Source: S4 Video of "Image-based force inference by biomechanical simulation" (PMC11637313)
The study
The authors build a method that infers cell surface tension, adhesion and local forces from the 3D shapes of cells in early C. elegans embryos, and test its tension estimates against laser cuts made in the actomyosin cortex of living embryos.

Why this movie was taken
It is an example from the control set in the polarizing one-cell embryo (zygote, P0), used to check the cutting procedure. The cut is on the anterior side, at the 70% retraction stage (sample 220627-E3). The strain is RJ012: F-actin (Lifeact::mKate2) is red, non-muscle myosin NMY-2 (NMY-2::GFP) is green. A pulsed 355 nm laser is applied for 500 ms along an 8 µm line parallel to the anterior-posterior axis; which frame this falls in is not stated. Single confocal plane focused on the cortex (Airyscan), one panel, 26 µm wide, 1.03 s per frame, 50 frames. No clock, scale bar or labels are visible in the first and last frames.

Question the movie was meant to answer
How do the actin and myosin of the anterior cortex behave after a laser cut, and over what time?

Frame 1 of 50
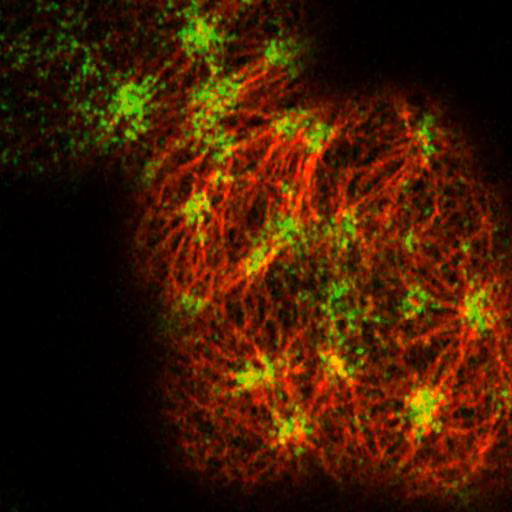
The system is the actomyosin cortex of the *C. elegans* zygote, a thin contractile sheet beneath the plasma membrane. NMY-2 filaments pull on crosslinked F-actin and generate tension. From other work, an active-RhoA oscillator makes cortical myosin pulse with a period of about 30 s (PMC5354522), although individual foci in the polarizing zygote can last around 2 min (measurement cited in PMC13630317). During polarization, a sperm-derived cue lowers contractility at the posterior, so the network flows anteriorly and carries PAR proteins with it. Cutting the anterior cortex along the anterior-posterior axis tests how much tension it carries across that axis: a stressed network should recoil from the cut, and any repair would show how quickly actin and myosin rebuild.

The cortex is now in its pulsatile, contractile state. NMY-2 is gathered into separate clusters a micron or two across, and actin bundles converge on several of them like asters or run between neighbouring ones, as expected if the foci pull on a connected network. Parallel bundles between clusters near the narrow neck suggest locally aligned tension, though alignment alone does not measure force. Beyond the neck, the cortex has finer, scattered NMY-2 and little actin, possibly the less contractile posterior side. The dark flanks are probably membrane curving or folding out of the focal plane. No linear gap is evident, so this probably precedes the cut.

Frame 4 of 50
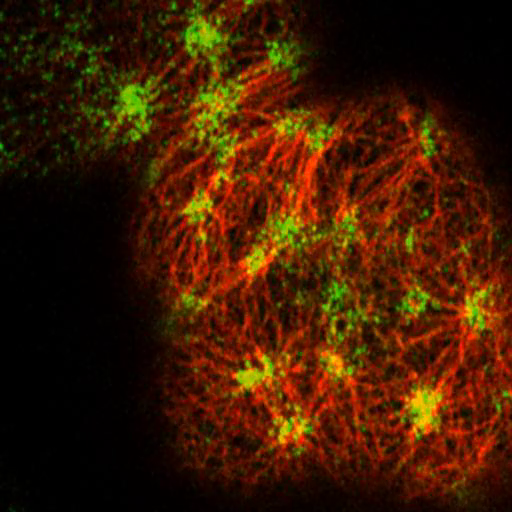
The cortex remains intact and under its own myosin-driven pull. Over these 3 seconds, NMY-2 foci keep their identities and the actin bundles joining them stay connected, with no gap or sudden recoil to indicate that the laser has fired. That persistence fits foci that last tens of seconds or longer in other studies, so this interval gives an uncut baseline against which a later displacement can be judged.

Within the foci, the fine NMY-2 puncta rearrange slightly, probably through filament turnover and local contraction. The cortex is already flowing: foci at the neck and just beyond it creep 0.15–0.2 µm with a component toward the larger anterior domain, about 3 µm/min in all, while those deep in that domain do not measurably move. Myosin pulling from the anterior would do this, although the flow also has a sideways part that could include turning of the cell or chiral flow. The small actin-poor meshes between bundles were already there, so they are ordinary openings in the network and not wounds.

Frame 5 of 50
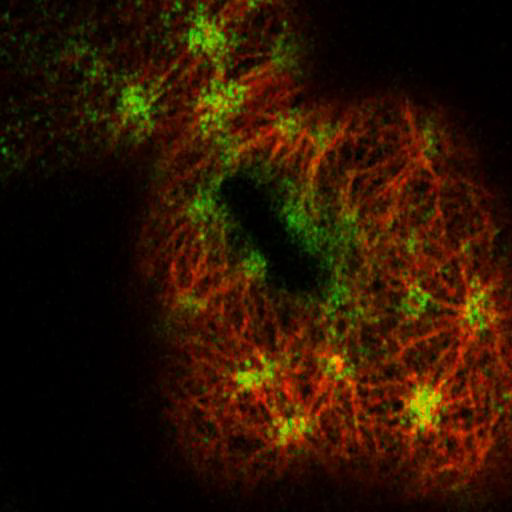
The laser has now severed the anterior cortex, and the network has begun to open under its own tension. Within about a second, a gap roughly 7 µm long and 2 µm wide, nearly empty of both Lifeact and NMY-2, has appeared along the anterior-posterior axis, cutting through a large NMY-2 focus. Most of its width must be ablated or bleached material, because the cortex on the two sides has separated by only about 0.2–0.25 µm. Both flanks retreat, each by about 0.1–0.15 µm, as expected when bundles pulling across the line are cut. This is 6–8 µm/min per side as a one-second average, close to the roughly 10 µm/min initial recoil reported for this anterior cortex (PMC13630317). The separation is still about 0.1–0.2 µm for cortex 5 µm from the line, so the release spreads sideways through a connected, viscous sheet; deep foci beyond the end of the cut hardly move.

Lifeact is reduced in a graded halo reaching about 4 µm from the cut, whereas NMY-2 is nearly normal from about 1–1.5 µm outward. F-actin may have been cut or disassembled there, leaving myosin at the edge, but stronger bleaching of mKate2 would look the same. The whole cortex also dims, and some distant foci blur, so part of the loss is bleaching or a small focus shift. No repair is visible yet.

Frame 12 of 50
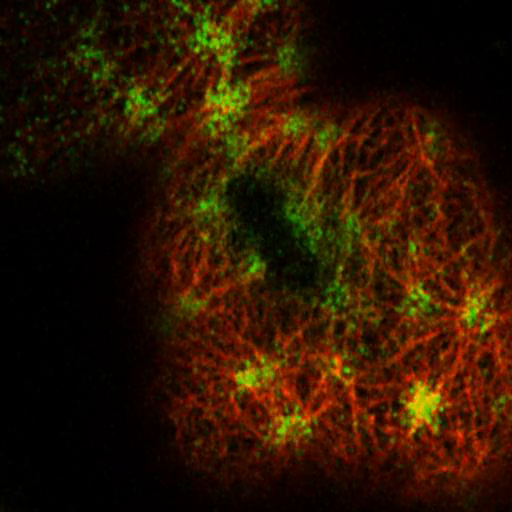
The cut cortex finishes its recoil and starts to refill. The flanks separate further for only about two more seconds, reaching roughly 0.3–0.45 µm in total, and then hold still, so the local tension is released or balanced by drag. In other early embryonic cells of this strain, the cut is widest 3–5 s after ablation (PMC8484649). NMY-2 begins returning almost at once, from about a tenth of the surrounding level to a third by the end of the interval, first as haze and then as faint speckle that softens the gap's edges. New cortex is probably assembling on the membrane from cytoplasmic myosin, though out-of-focus cytoplasm could add haze. Lifeact also rises inside the gap but reaches only about a tenth of the surrounding level. On the anterior-lateral flank, thin Lifeact strands re-emerge within the myosin-rich rim; actin regrowth or exchange of bleached Lifeact would both do this.

The foci around the neck have moved 0.3–0.5 µm, of which 0.2–0.35 µm is toward the anterior, while deeper ones barely shifted. This continues the flow seen before the cut at 3–4 µm/min overall. One small anterior focus has faded, so pulsatile turnover continues away from the wound.

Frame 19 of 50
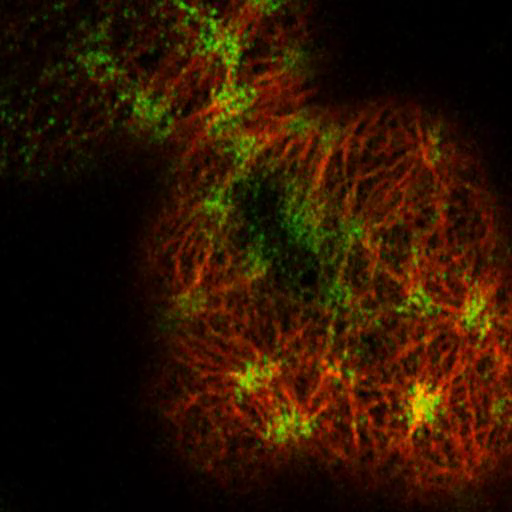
The wounded cortex is rebuilding in place, and NMY-2 is returning ahead of actin. Over these 7 seconds myosin puncta accumulate gradually inside the gap, first as sparse speckle and then as a hazy mesh that nearly bridges its middle and leaves darker pockets toward each end. Myosin in the former gap climbs from about a third to more than half of the level in intact cortex, while Lifeact only doubles to about a fifth and shows no clear filaments in the interior. NMY-2 is probably binding fresh from cytoplasm onto sparse new filaments too faint to resolve; bleached Lifeact could exaggerate the lag.

The flanks approach each other by less than 0.1 µm in most places, and no continuous actomyosin ring forms around the gap, so it is narrowing mainly by assembly from its edges and floor, not by purse-string contraction. The small focus on one edge has become dimmer and more diffuse, perhaps finishing its pulse or losing support from cut bundles.

The foci around the neck shift another 0.3–0.4 µm, 0.2–0.3 µm of it toward the anterior, while deep anterior foci stay put, so cortical flow continues despite the local cut.

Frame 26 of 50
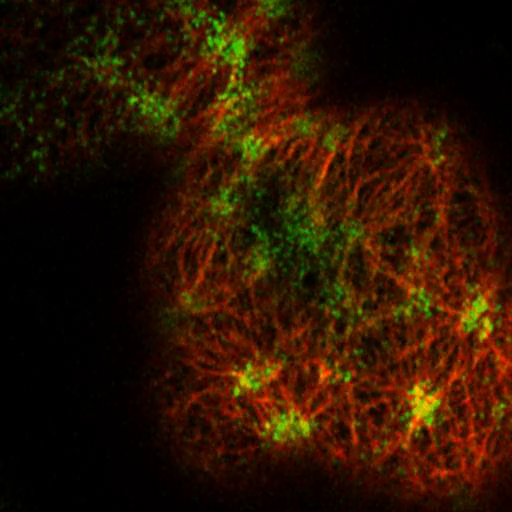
The wound floor is becoming a continuous NMY-2 mesh. About 21 seconds after the cut, myosin puncta have filled and bridged the middle of the gap to nearly the average level of intact cortex, leaving a shrinking dark pocket at the end nearest the neck and a small hole toward the other end. The infill is gradual and patchy, which fits myosin binding from the cytoplasm across the exposed membrane. Lifeact has reached only about a third of the surrounding level and shows almost no clear filaments there, so the new cortex is probably actin-poor and weakly connected, though lasting mKate2 bleaching remains possible.

The NMY-2 focus beside the neck end of the wound has moved about 0.3 µm toward the gap, while the opposite flank moves slightly the same way. The flanks are therefore about 0.1–0.2 µm closer in most places, and cortex 4–5 µm from the line converges by a similar amount. Broad compression by the ongoing flow explains this better than contraction around the wound.

At the neck, one large focus has loosened and dimmed while its neighbour nearer the wound has become more compact, so pulsatile myosin turnover continues beside the repair. The deep anterior foci remain nearly stationary.

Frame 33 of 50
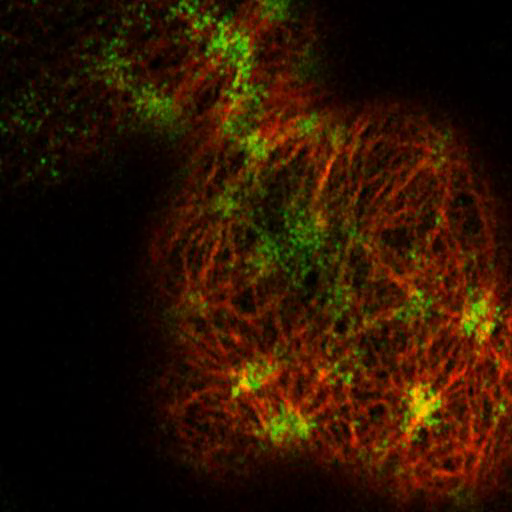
The new cortex over the wound is maturing slowly, with NMY-2 now about level with the intact cortex and F-actin still climbing behind it. About 28 seconds after the cut, the dark pocket nearest the neck has gradually filled with weak myosin speckle and faint Lifeact threads extending from the rim, and Lifeact there has reached about half of the surrounding level against a third in the middle. Fresh filament assembly or inward growth from the edges would explain this, as would unbleached Lifeact exchanging onto existing actin. The small hole toward the other end persists, so repair is incomplete.

The myosin forms a loose cluster in the middle, about half as bright as the strongest deep foci, and actin bundles do not converge on it, so it probably transmits little tension yet. The flanks keep drifting together by about 0.1–0.2 µm in most places and are back near their spacing before the cut. Cortex 4–5 µm away converges as well, so this is more likely flow compressing the whole region than a ring pinching around the wound.

The neck foci creep another 0.2–0.35 µm, while the deep anterior foci keep their place and their actin asters. NMY-2 has faded from the focus on one wound flank and from small foci along the opposite side of the domain, consistent with continuing pulse turnover.

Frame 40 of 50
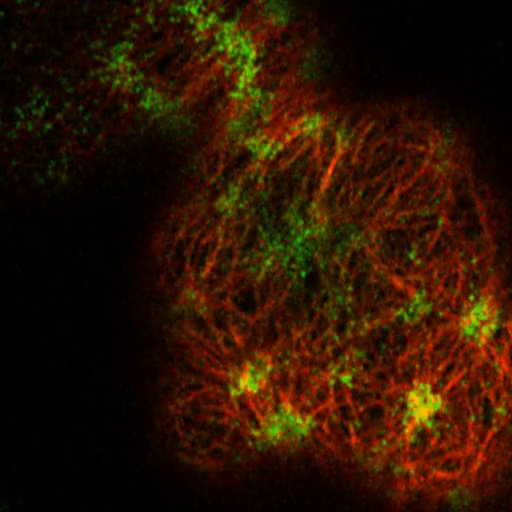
Myosin recruitment to the wound is slowing, while F-actin is still returning. About 36 seconds after the cut, NMY-2 in the former gap is only about 10% above its level 7 seconds earlier and has not risen over the last 3 seconds, while the cluster spreads and looks looser along one edge, so binding and loss are probably near balance. Lifeact rises slowly to about two fifths of the surrounding level. Faint threads now cross more of the pocket nearest the neck, but the patch's middle remains actin-poor and the small hole toward the other end persists. The patch has neither contracted into a compact focus nor gathered an aster, so this part of the cortex has regained cover but probably not its former tension.

The neck foci move another 0.2–0.3 µm, with a smaller component toward the anterior. One spreads along the actin bundle joining it to its neighbour, and that bundle looks sharper, perhaps from alignment under tension. Beyond the neck, scattered NMY-2 puncta gather into clearer clusters, suggesting new pulses even there. The deep anterior foci keep their places and asters, though one loosens slightly, so the wound has not disrupted the wider network.

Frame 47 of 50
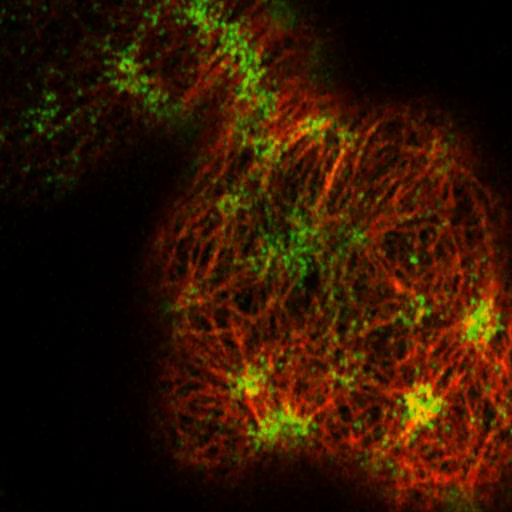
The repaired patch is settling: about 43 seconds after the cut, NMY-2 covers most of the former gap and rises only a few percent, mostly toward the end deeper in the anterior domain. Lifeact keeps climbing slowly, to nearly half of the surrounding level, but the middle remains poor in clear filaments. The small hole persists, and the patch has neither contracted nor gathered an aster. This supports nearly balanced myosin binding and loss on an actin network that is still being rebuilt, although lasting mKate2 bleaching could hide some filaments. A small, uniform brightening of each marker near the end is a display step and not recruitment.

Elsewhere, the cortex keeps remodelling. A weak focus anterior to the wound gradually breaks into sparse puncta, probably as its pulse ends, while the strongest deep foci keep their asters. Those foci have now lasted about 48 seconds, longer than the 30 s oscillation of myosin in this cortex but well within the 2-minute focus lifetimes reported from other work (cited in PMC13630317).

At the neck, NMY-2 clusters extend into a more continuous chain, and several clusters there and beyond creep another 0.2–0.35 µm, 0.1–0.25 µm of it anteriorly. The focus beside the wound moves less than half as far as those at the neck's edge, so flow slows as it reaches the anterior domain.

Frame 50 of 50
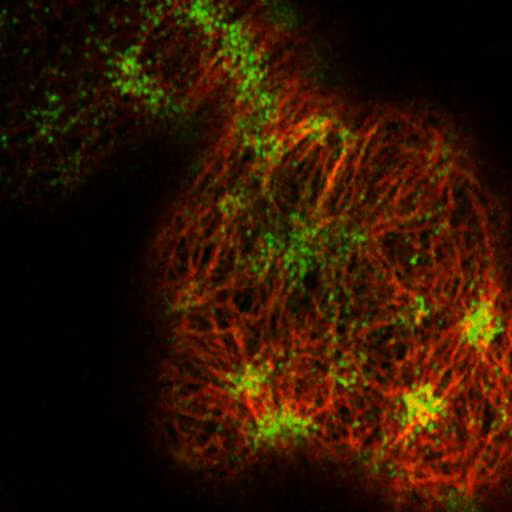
The cortex ends the movie with NMY-2 over the wound nearly steady and actin still recovering, about 46 seconds after the cut. The wound keeps its patch of NMY-2 puncta, which rearrange without the patch becoming clearly denser or contracting. Lifeact has reached only about half of the surrounding level and remains sparse in the middle, and the small hole persists, so this part of the cortex is covered but has not regained its former architecture.

Anterior to the wound, a weak focus loses its outlying NMY-2 puncta while a short actin bundle next to it gradually fades, as expected if a pulse is ending and its filaments are disassembling. The strong deep foci and their asters stay put. Beyond the neck, myosin clusters creep only about another 0.1 µm, at the limit of what 3 seconds can show but in line with the continuing slow flow.

Overall, recoil took two to three seconds and opened the cortex by only 0.3–0.45 µm, myosin cover returned over some 20–30 seconds, and actin recovery is still incomplete. The lag probably reflects slow rebuilding of the actin network, though mKate2 bleaching may exaggerate it.

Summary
The zygote's cortex is a thin, crosslinked F-actin network that NMY-2 pulls into foci, many with actin asters. Before the cut (frames 1–4, 0–3 s), foci and bundles form a connected sheet that is already flowing. By frame 5 (about 4 s), the laser has opened a gap roughly 7 × 2 µm through a large focus. Both flanks retreat, separating by 0.2–0.25 µm in the first frame and 0.3–0.45 µm by about two seconds later, probably as severed bundles release tension. Opening then stops. NMY-2 begins returning within a few seconds, bridges the middle and nears the level of intact cortex by frame 26 (about 21 s after the cut), and then rises slowly toward a plateau; it is probably recruited from cytoplasm. Lifeact climbs throughout but is only about half its surrounding level at frame 50 (about 46 s after the cut). No contractile ring appears. From about frame 19 the flanks drift back by a few tenths of a micron in most places, but so does cortex 5 µm away, so flow compressing the region explains this best. Meanwhile, foci at the neck drift 2–2.5 µm at about 3 µm/min, with about 1.5 µm of it toward the anterior, while deep anterior foci stay nearly still, so the cut leaves the wider network working.

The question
The movie answers this largely for timing: a gap opens within one frame interval (frames 4–5), recoil ends by about frame 7, NMY-2 returns over about 20–30 s (frames 7–33), and Lifeact recovery is slower and incomplete (frames 33–50). The same strain cut in later embryonic cells shows a modest recoil, maximal after 3–5 s, and repair in about 25 s (PMC8484649). In the posterior-cut movie of this series (S5), NMY-2 also returns to its surroundings' level in about 15–18 s while Lifeact lags, so the order is not peculiar to the anterior. Tension is less clear. Both flanks move, at 6–8 µm/min averaged over the first second, near the roughly 10 µm/min reported for the anterior cortex (cited in PMC13630317), but a 1 s interval misses the fastest part and the gap's width is mostly ablated or bleached material. A cut along this axis tests only the tension across it. Stronger mKate2 bleaching could exaggerate the actin lag, and the whole view dims at the cut. One embryo without a sub-ablation bleaching control cannot give a reliable tension value.

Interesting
1. Three or four deep anterior foci persist for about 50 s with little loss of NMY-2, while weaker ones nearby disperse. This exceeds the 30 s myosin oscillation measured in the zygote (PMC5354522) but fits reported focus lifetimes around 2 min (cited in PMC13630317). Why neighbours differ is unknown; continued RhoA activity or slow disassembly are guesses. Imaging a RhoA biosensor with NMY-2, and tracking single NMY-2 particles, would separate these.

2. The in-focus neck narrows from roughly 10–11 to about 8 µm while actin bundles there run across the anterior-posterior axis. This could be a ruffle or the pseudocleavage furrow beginning to ingress, with bundles aligned by compressive flow as shown for that furrow (PMC5117871). I am moderately sure of narrowing, but a focal shift could contribute. Z-stacks, and cuts along and across the axis, would test shape and anisotropic tension.

3. The wound patch regains NMY-2 without gathering an aster, so myosin recruitment alone may not restore contractility. Confidence is low because of bleaching. Swapping fluorophores, adding a sub-ablation control, perturbing formin CYK-1 and recutting the patch would test this.

